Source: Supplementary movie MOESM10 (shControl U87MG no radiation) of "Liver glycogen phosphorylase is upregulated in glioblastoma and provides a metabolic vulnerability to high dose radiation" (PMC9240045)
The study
The authors use human glioblastoma cell lines to test what glycogen breakdown by the liver isoform of glycogen phosphorylase (PYGL) does in the response to ionising radiation. They compare U87MG cells carrying a PYGL-knockdown shRNA (shPYGL) with cells carrying a non-targeting shRNA (shControl), with or without irradiation.

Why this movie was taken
It belongs to a set of live recordings used to look at cell division. This one is the unirradiated shControl condition. DNA is labelled with SiR-DNA, a live-cell DNA dye, shown here in red; there is no other marker. Single panel, spinning-disc confocal, 20x or 63x objective (which one is not stated for this file). The methods give one image every 2 min; the file has 103 frames but only about 31 distinct images, so many are repeats. No clock or scale bar is seen in the first and last frames.

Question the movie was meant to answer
How does the DNA of an unirradiated control cell behave over the recording?

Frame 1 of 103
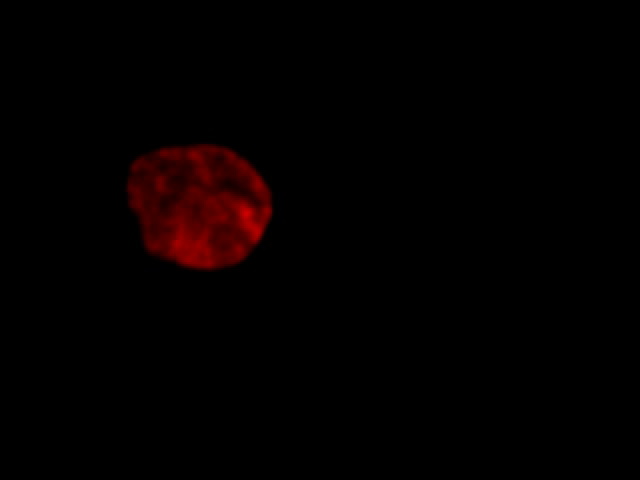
This U87MG glioblastoma cell is still in interphase, or at the latest at the very start of prophase: SiR-DNA, which binds DNA and fluoresces more strongly once bound, fills one large nucleus with a sharp, continuous edge, and no separate chromosomes can be made out. The chromatin is uneven, with bright clumps, densest along one side of the nuclear rim, that are probably heterochromatin packed against the lamina, and dim pockets that may be nucleoli, where DNA is sparse. The coarse texture could also be early condensation in late G2, which one image cannot settle. A shallow indentation on one side is common in the irregular nuclei of tumour cells.

If the cell divides, condensins would compact the replicated DNA, the envelope would break down, and the spindle would align the chromosomes and then pull sister chromatids apart once the checkpoint is satisfied. Only the DNA is labelled, so spindle, membrane and cytoplasm must be inferred.

This cell keeps PYGL, so it can presumably still break down glycogen, and it has not been irradiated. It sets the baseline against which lagging chromosomes, bridges, micronuclei or failed division in the other conditions can be judged. No micronucleus or detached DNA fragment is visible beside the nucleus at the start.

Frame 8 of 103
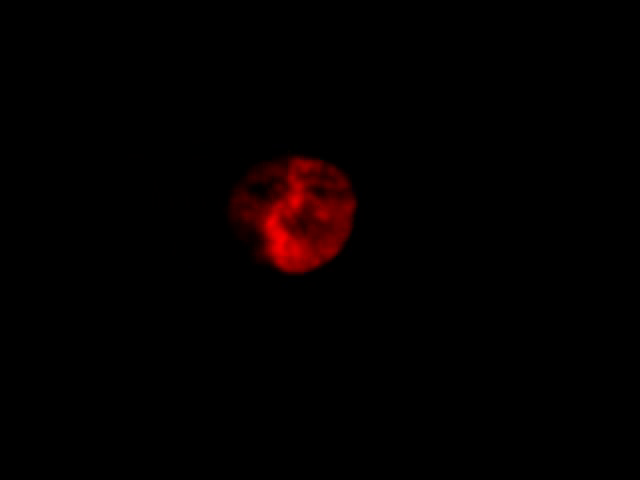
The nucleus is probably moving toward division, most likely into prophase, though it has not clearly entered mitosis. Its outline has become smaller and rounder, and SiR-DNA has gathered into a thick, bright band that grew from separate patches. This fits condensins compacting replicated chromatin while the cell begins to round up. No individual chromosomes are resolved, and the smooth rim on the brighter side suggests that the envelope still holds the chromatin there.

The band borders a much dimmer lobe, and the notch beside it looks deeper. The nucleus may be folding or tilting, so that one part lies thicker in the focal plane and the other slips out of it; the dim side therefore need not have lost DNA. In other cells, dynein and microtubules dent the envelope near the centrosomes in late G2 and prophase, which could explain the notch, but neither is labelled here. The whole nucleus has also shifted, but with no neighbour for reference, stage drift cannot be separated from cell movement.

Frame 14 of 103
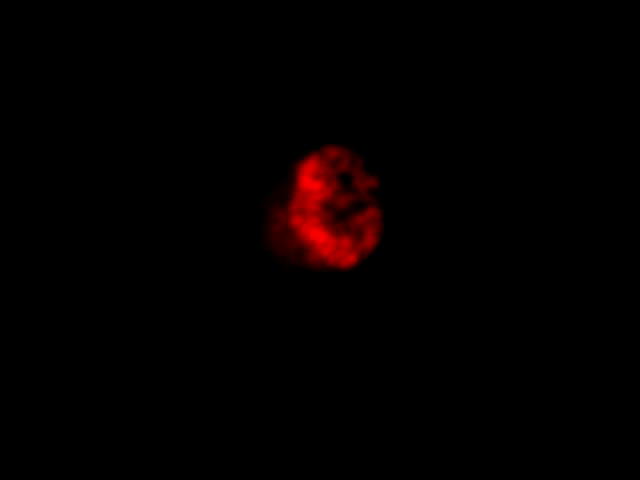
The chromatin is now condensing in earnest, which makes late prophase the best reading, perhaps on the verge of prometaphase. SiR-DNA has resolved into coarse, bright lumps with DNA-poor gaps between them, as expected when condensins compact replicated chromatin into chromosomes, though no single chromosome can be traced. The change appears in one step between distinct images, so its course is not resolved.

The smooth rim opposite the bright band, earlier taken as a sign of an intact envelope, is now ragged, with a clump protruding beside a gap. Lamina disassembly and envelope breakdown could release chromatin this way, but a folded or tilted nucleus could look similar, and no envelope marker settles it. The DNA-poor pockets may be space cleared by condensation or the remains of nucleoli, which normally disassemble in prophase.

The bright DNA forms a thick arc around these pockets. Early spindle microtubules can arrange chromosomes in a ring, but here that is only a guess. The dim lobe has shrunk, probably because the nucleus turned or moved in focus.

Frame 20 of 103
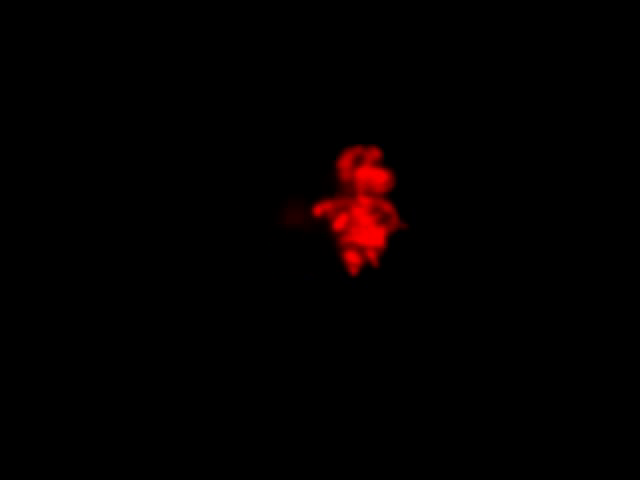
The cell is now in prometaphase: the nuclear envelope has almost certainly broken down, and the spindle has probably begun to capture chromosomes. SiR-DNA no longer fills a rounded nucleus but marks a compact, bright, irregular mass with no continuous edge, from which thick rods and loops project. These are probably chromosome arms, or small groups of them, compacted by condensins. This outcome supports the late-prophase reading of the ragged rim.

The mass is narrower than the nucleus was but almost as long, which may be an early step toward a metaphase plate as kinesins and kinetochore microtubules bring chromosomes together. Arms still stick out on both sides, so alignment is incomplete, and the checkpoint is presumably still holding back anaphase. The narrow waist is probably uneven gathering, not sister separation.

A faint patch lies apart on the side where the dim lobe was. It could be an out-of-focus chromosome still near a pole, or blur from DNA above or below the focal plane; it should not yet be called a micronucleus or fragment.

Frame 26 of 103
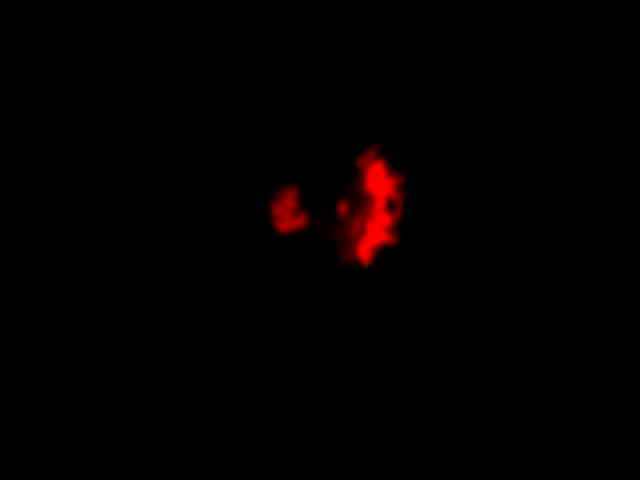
The cell is in prometaphase, and its chromosomes now appear as two unequal groups with a DNA-poor space between them. The broad mass has narrowed in one step into a bar with short projecting arms, and its waist has largely closed, which supports uneven gathering over sister separation. The faint patch to one side has become a distinct, lumpy cluster in the same place, holding roughly a sixth of the visible signal, so it is real DNA that has come into focus rather than blur from the main mass.

The bar could be an early metaphase plate seen edge-on, with the cluster waiting near a spindle pole for CENP-E and microtubules to bring it in. Alternatively, bar and cluster may be two sides of a ring of chromosomes around the young spindle, cut by the focal plane; in HeLa cells, prometaphase chromosomes gather around the nascent spindle before they reach its equator (PMC5832872). Displayed SiR-DNA falls by about a sixth in this step although no DNA should be lost, so some chromosomes have probably left the focal plane.

A small spot between the groups may be one chromosome or the tip of an arm. The cluster is too small, and was there too early, to suggest anaphase. Unfinished alignment would normally keep the checkpoint active; a detached fragment or neighbouring DNA remains possible.

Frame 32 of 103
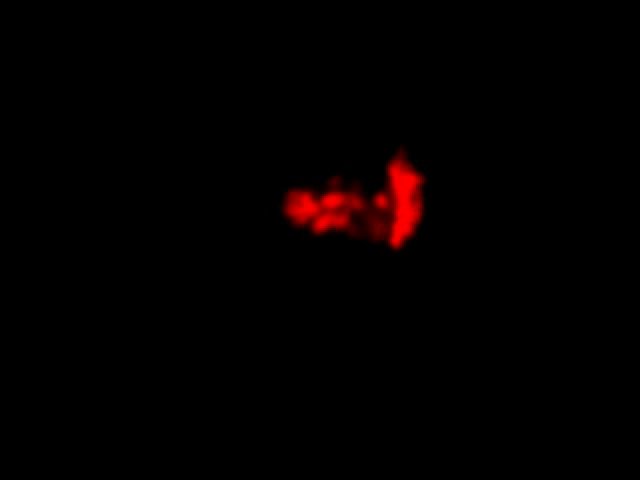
The cell still has its chromosomes in two groups, but many more of them are now visible outside the bar, so prometaphase remains the best reading. Between a quarter and a fifth shorter, the bar is compact, with fewer projecting arms. It has also lost SiR-DNA signal, so it is not simply gaining chromosomes as a tightening plate would; some have probably left it or moved out of focus.

The cluster is brighter, and several rod-like lumps now lie between it and the bar. Together they hold nearly half of the visible DNA, up from about a quarter one step before. Some may be moving along spindle microtubules, carried by CENP-E, and the small spot near the bar, if it is the same one, has closed part of its gap. However, total signal has partly recovered, so much of this DNA has probably come into focus. Two groups of similar weight joined by scattered chromosomes fit opposite sides of a ring around the spindle better than a finished plate with a few stragglers.

The near-equal split also makes an uneven anaphase with lagging chromosomes harder to dismiss by size alone. The outer group is a cluster of lumps rather than a matching plate, though, so unfinished alignment, probably with the checkpoint active, remains more likely.

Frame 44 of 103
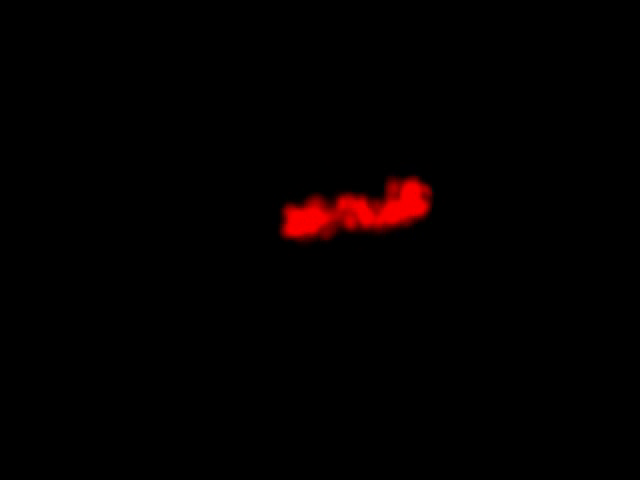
The cell is gathering its chromosomes into one long, lumpy band, probably a metaphase plate forming at a steep angle (about 70 degrees) to the earlier bar. The bar shortened while SiR-DNA-labelled chromosomes filled the space between it and the cluster, first as scattered, dim lumps and then as a nearly continuous row. The earlier two groups have become the two ends of this band, so neither was the plate on its own.

Kinetochore microtubules and motors are probably bringing chromosomes to the equator, where a ring around the spindle would look like two masses in section and then like a band as it flattens and turns edge-on. In HeLa cells, laterally attached chromosomes form such a ring at the spindle equator before they bi-orient (PMC5832872). A spindle that turned while late chromosomes congressed would look similar, and no spindle marker can separate the two.

Anaphase with bridging chromatin remains possible, since the bright ends are joined by thinner DNA. However, the ends have moved apart by only about a tenth and the middle has filled rather than cleared, which favours alignment. A tilted or multipolar spindle could also give this shape. The loops and gaps suggest that alignment is incomplete, with the checkpoint probably still active.

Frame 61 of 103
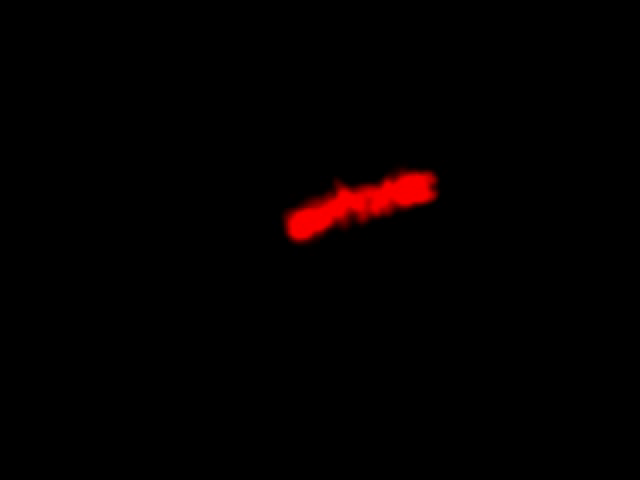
The cell has now formed a convincing metaphase plate, seen nearly edge-on. The loose, kinked row of chromosomes has filled in and straightened, while its two ends stayed about the same distance apart, which makes anaphase with bridging chromatin much less likely. Opposing kinetochore microtubules are probably balancing the sister chromatids at the equator, while chromokinesins push the arms outward; short arms still stick out from both faces, mostly near the middle.

The thick ends and thinner centre would fit an optical section through a ring of chromosomes around the spindle, an arrangement known from HeLa cells (PMC5832872). This supports reading the two earlier groups as opposite sides of such a ring rather than as a plate with chromosomes stranded at a pole, though a single optical plane cannot prove it.

The band has also tilted slightly, perhaps because cortical dynein is turning the spindle. No chromosomes are visible off the plate in this plane, so the checkpoint may be close to satisfied, but sister chromatids have not visibly separated.

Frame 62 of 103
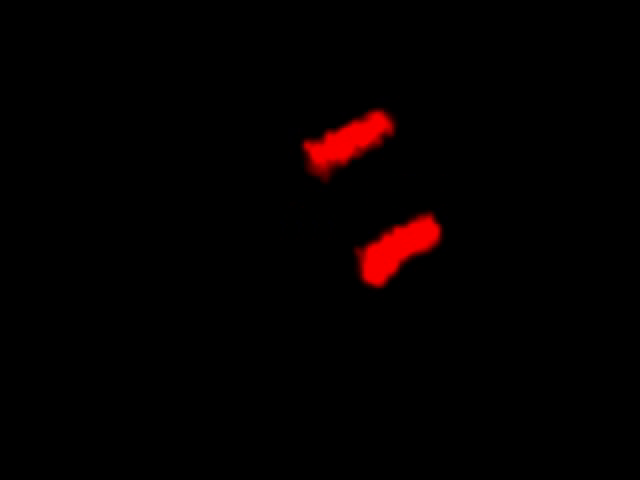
The cell has entered anaphase and is already well into it: the single plate has become two parallel, similar-sized chromosome masses with a wide dark gap between them. They lie on either side of the old plate, along an axis almost perpendicular to it, which confirms that the band was the metaphase plate and favours a bipolar spindle over a multipolar one. The checkpoint must have been satisfied, letting APC/C-Cdc20 activate separase, which cuts cohesin. Shortening kinetochore fibres and an elongating spindle probably then drew the sisters apart, but onset fell between images, so their contributions cannot be separated.

Each mass is shorter than the metaphase plate, as expected when chromosomes converge toward a pole, and one curves around its presumed pole. Faint projections at the edges point toward the midzone and are probably trailing arms. No lagging chromosome or bridge is visible in this plane, though SiR-DNA could miss ultrafine bridges. Cytokinesis cannot be judged.

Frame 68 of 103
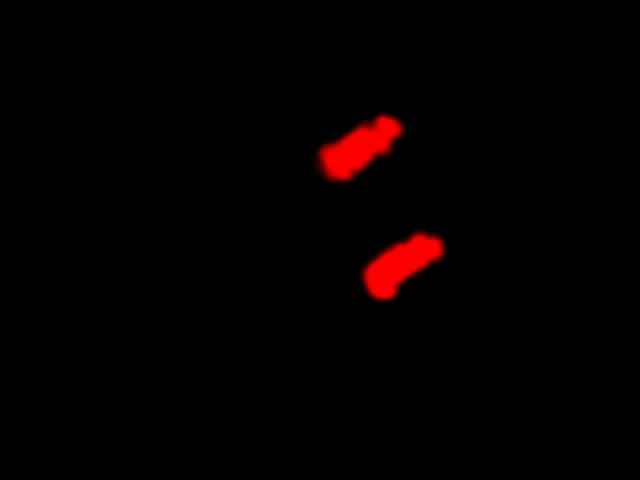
The cell is finishing chromosome separation and is now in late anaphase, perhaps nearing telophase. The two sister sets are only about a twentieth farther apart than before, so most of the separation took place in the unseen step after metaphase. Any further spindle elongation is now slow; both sets also shifted the same way, which is probably cell or stage movement.

Each set has become a little shorter and smoother-edged, and the faint projections toward the midzone have gone. The trailing arms have probably been drawn into the main masses. Tighter chromosome compaction need not be involved: live imaging of NRK cells placed maximal compaction in late anaphase, but electron microscopy of human RPE1 cells found that total chromosome volume already rises then, before the nuclear envelope is deposited (PMC11346515). Gathering into one compact mass would help each daughter build a single nucleus, but no envelope marker shows whether that has begun. The SiR-DNA display is saturated, so compaction inside the masses cannot be judged.

The midzone remains free of visible bridges or lagging chromosomes in this plane. The knob at one end of one set is still attached, so it is not a micronucleus.

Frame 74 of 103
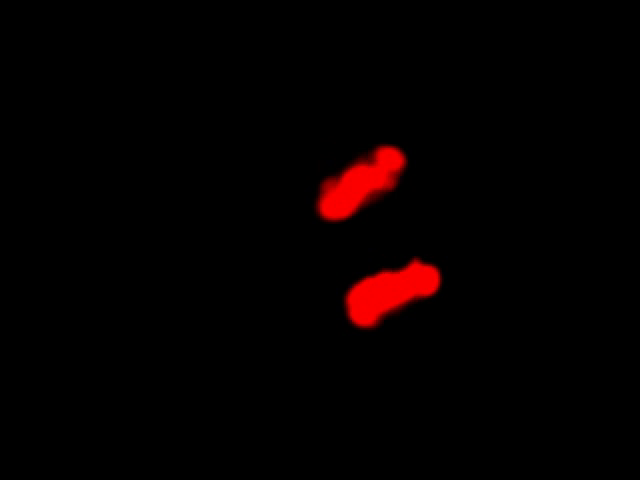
The cell is no longer separating its sister chromosome sets in this view, and is probably passing from late anaphase into telophase. The two sets lie slightly closer together than before, by under a tenth, so any spindle elongation has slowed or paused. The small approach could reflect relaxation of the spindle, or a tilt of the division axis out of the focal plane. Their shared shift is again cell or stage movement.

Both sets have enlarged together: each is about a tenth longer and covers a fifth to a quarter more area. Early loosening of the chromosomes is possible, and in RPE1 cells their volume already rises in late anaphase (PMC11346515). However, displayed SiR-DNA rises by about as much, so more of each set may simply lie in the optical section; rotation or focus could explain both changes.

The sets are no longer quite parallel, because one has turned by about ten degrees, as might happen when the daughters start to move independently. Its sister has dim margins around a bright core.

The terminal knob is rounder but still joined to its set. A small point on the other set faces the midzone, probably a chromosome arm, and no bridge crosses the gap in this plane. Envelope re-formation and cytokinesis remain unseen.

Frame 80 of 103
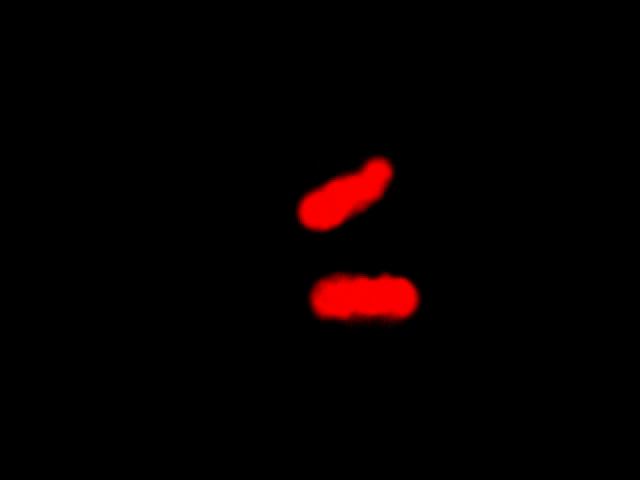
The cell is most likely in telophase: its two sister chromosome sets have come slightly closer together again, with no sign of further spindle elongation in this view, and they are now reorienting separately. One set has turned by about 25 degrees until the two are clearly out of parallel, while its sister has kept nearly the same tilt. In other cells, sister nuclei often rotate as the spindle disassembles and the furrow closes, but neither is labelled here, and a tilt of the division axis could also shorten the gap.

The set that turned is slightly longer and more evenly thick, with a blunter, scalloped outline and dimmer SiR-DNA at one end. Early decondensation is possible, though rotation could show the same chromatin from another side. The other set has lost most of its dim margins, so these were probably a focus effect rather than decondensation.

Its terminal knob now blends more smoothly into the main mass, which favours its inclusion in the daughter nucleus. The midzone remains clear of visible bridges and lagging chromosomes.

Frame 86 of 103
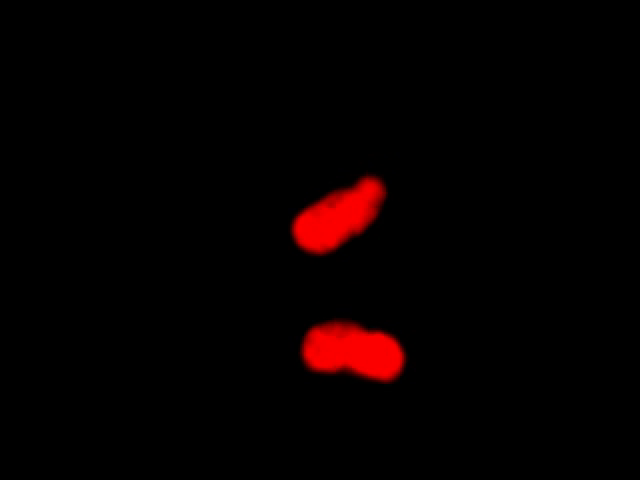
The cell is most likely in telophase, with its two daughter chromosome sets moving apart again while their chromatin begins to loosen. The distance between their centres has grown by nearly a third in one step. Daughter cells pulling away from each other as they re-spread could cause this, as in other cultured cells, but late spindle elongation or a division axis tilting back into the focal plane is also possible.

Both sets are broader, though not longer, and dim patches now interrupt the saturated SiR-DNA signal. Changes in both daughters make early decondensation more likely than before, although a focus shift could contribute. The set that turned in the previous step has turned a little further and bent into two lobes, perhaps as a re-forming envelope wraps an uneven chromosome mass. The other keeps its knob, dimmer but still attached, so inclusion in the main nucleus remains likely. No bridge or lagging chromosome is visible despite the wider gap, which supports clean segregation in this plane.

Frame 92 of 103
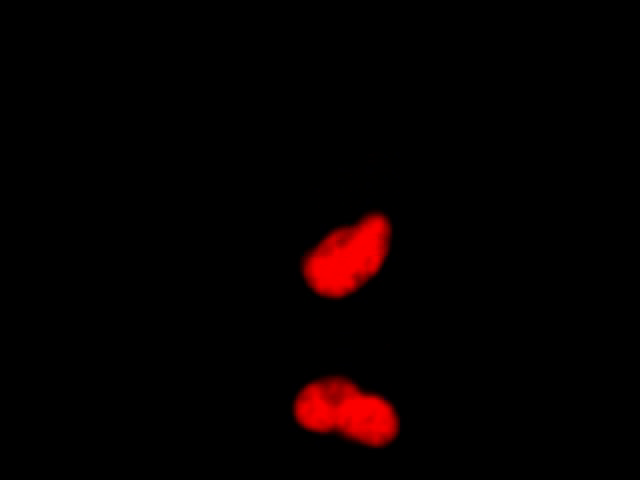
The two daughters are now rebuilding interphase-like nuclei, so late telophase is the best reading. Both chromatin masses are broader and rounder, and the dim patches in their SiR-DNA signal have spread and deepened. Persistence in both daughters makes real decondensation more convincing than a focus shift. Condensins are probably releasing the chromatin while re-formed envelopes import protein and swell the nuclei, as known from other human cells. Some DNA-poor pockets could be nucleoli starting to reassemble, but neither envelope nor nucleoli are labelled.

The daughters have moved farther apart, by roughly a seventh. Separation as they re-spread would explain this, but a tilt of the division axis still could too. Their larger shared shift is cell or stage movement.

The knob now blends into a tapered end of its nucleus, which fits its inclusion without proving that it has merged. The sister nucleus remains two-lobed, with a cleft and a dim patch between the lobes, but the lobes are joined, so this is not a micronucleus. No bridge or stray DNA is visible in this plane.

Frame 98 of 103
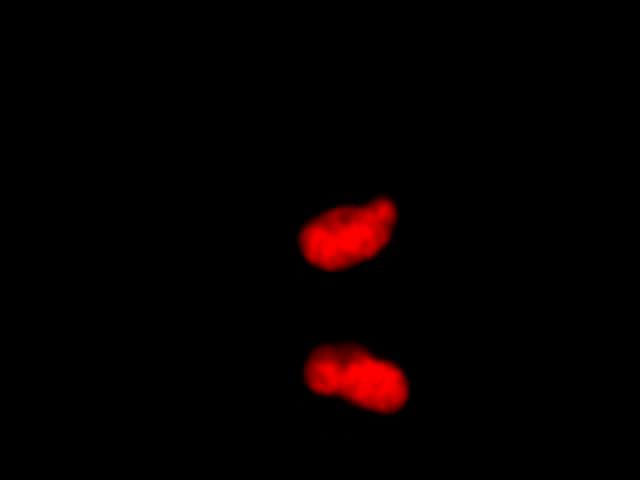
The two daughter nuclei are still loosening their chromatin, in late telophase or perhaps very early G1. SiR-DNA has lost much of its saturation, most clearly in the nucleus with the tapered end, and shows mottled texture with DNA-poor gaps inside smooth outlines. Neither nucleus has clearly grown, so decondensation within re-formed envelopes is likely, but swelling is not shown. Bleaching or a focus shift could add to the dimming, although its patchiness argues against bleaching alone.

The tapered end shows a rounded knob again, joined by a broad neck. It is probably a lobe of the same nucleus, and is not a micronucleus in this plane. The sister keeps its two lobes, one now dimmer.

The daughters lie slightly closer, by under a tenth, so their separation is not steady and re-spreading is less certain. No bridge or stray DNA is visible between them.

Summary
An unirradiated control U87MG cell completed one division of its nucleus. The file holds 18 distinct images, about one per six frames, so at 2 min per image it covers about 34 min. Times below assume that interval. They leave only about 16 min from envelope loss to separated sisters, which is quick beside an example HeLa cell that took 24-36 min to form a plate (PMC5832872), so the true interval may be longer.

SiR-DNA first showed one large nucleus (frame 1). Its chromatin condensed by frame 14 (~6 min), probably through condensins, and became an irregular prometaphase mass by frame 20 (~8 min). At frames 26–32 (~10–12 min) a dense bar and a separate cluster were visible. Chromosomes then filled the space between them, forming a band by frame 44 (~16 min) and a nearly edge-on metaphase plate by frames 56–61 (~20 min).

Two well-separated sister sets appeared at frame 62 (~22 min), implying that the checkpoint had been satisfied and separase had cut cohesin. The sets reoriented separately by frame 80 (~28 min), and their chromatin loosened from frame 86 to 98 (~30–34 min), giving two smooth-edged, interphase-like nuclei, each still lobed. Spindle, envelope and cytokinesis were unlabelled, so their roles are inferred.

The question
The DNA of this control cell condenses, aligns on one plate, divides into two similar-sized masses and decondenses into two nuclei. The movie answers this clearly for one cell: frames 14–20 show condensation, 26–61 alignment, 62–68 separation and 86–98 decondensation. No lagging chromosome, bridge, detached micronucleus or failed chromosome separation was visible after anaphase onset. Stray DNA masses do show up with the same stain in the study's irradiated control cell that underwent mitotic catastrophe, so large errors would probably have been seen.

It answers only partly whether segregation was faultless. Anaphase onset fell between images, display saturation hides detail, and DNA outside the optical plane or ultrafine bridges could be missed. SiR-DNA under illumination can itself cause anaphase bridges in four other human cell lines (PMC10509460), so bridges in sister movies would need an unstained control. Completed cytokinesis is not shown, and one cell cannot show what is typical or what PYGL or radiation does.

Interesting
First, the bar and off-bar cluster (frames 26–32) became the two ends of one band at about 70 degrees to the bar (frames 44–61). A chromosome ring around the spindle, cut by the focal plane, is the likelier reading: an irradiated control cell in this study shows an open ring, then two masses, then a band, and HeLa cells form an equatorial ring before bi-orientation (PMC5832872). Late congression with spindle rotation remains possible. Z-stacks with labelled tubulin, centrosomes and kinetochores would distinguish these.

Second, one daughter kept a terminal knob and the other became two-lobed (frames 80–98). Envelopes may have re-formed around uneven chromosome masses, and lobes might persist as irregular nuclei. I am confident of the shapes, less so of their origin. Lamin and BAF imaging, followed into G1, would test this.

Third, the sister sets approached by about a sixth (frames 68–80), parted by half (80–92), then approached slightly (98) while turning independently. Spindle relaxation, furrowing or daughter re-spreading could contribute, as could tilt. Displayed SiR-DNA also rose by about four fifths from metaphase to frame 92, which DNA content cannot do, so focus or dye changes affect the apparent sizes. I am moderately confident in the projected distances, but not in any mechanism. Three-dimensional tracking with tubulin and membrane markers would test this.

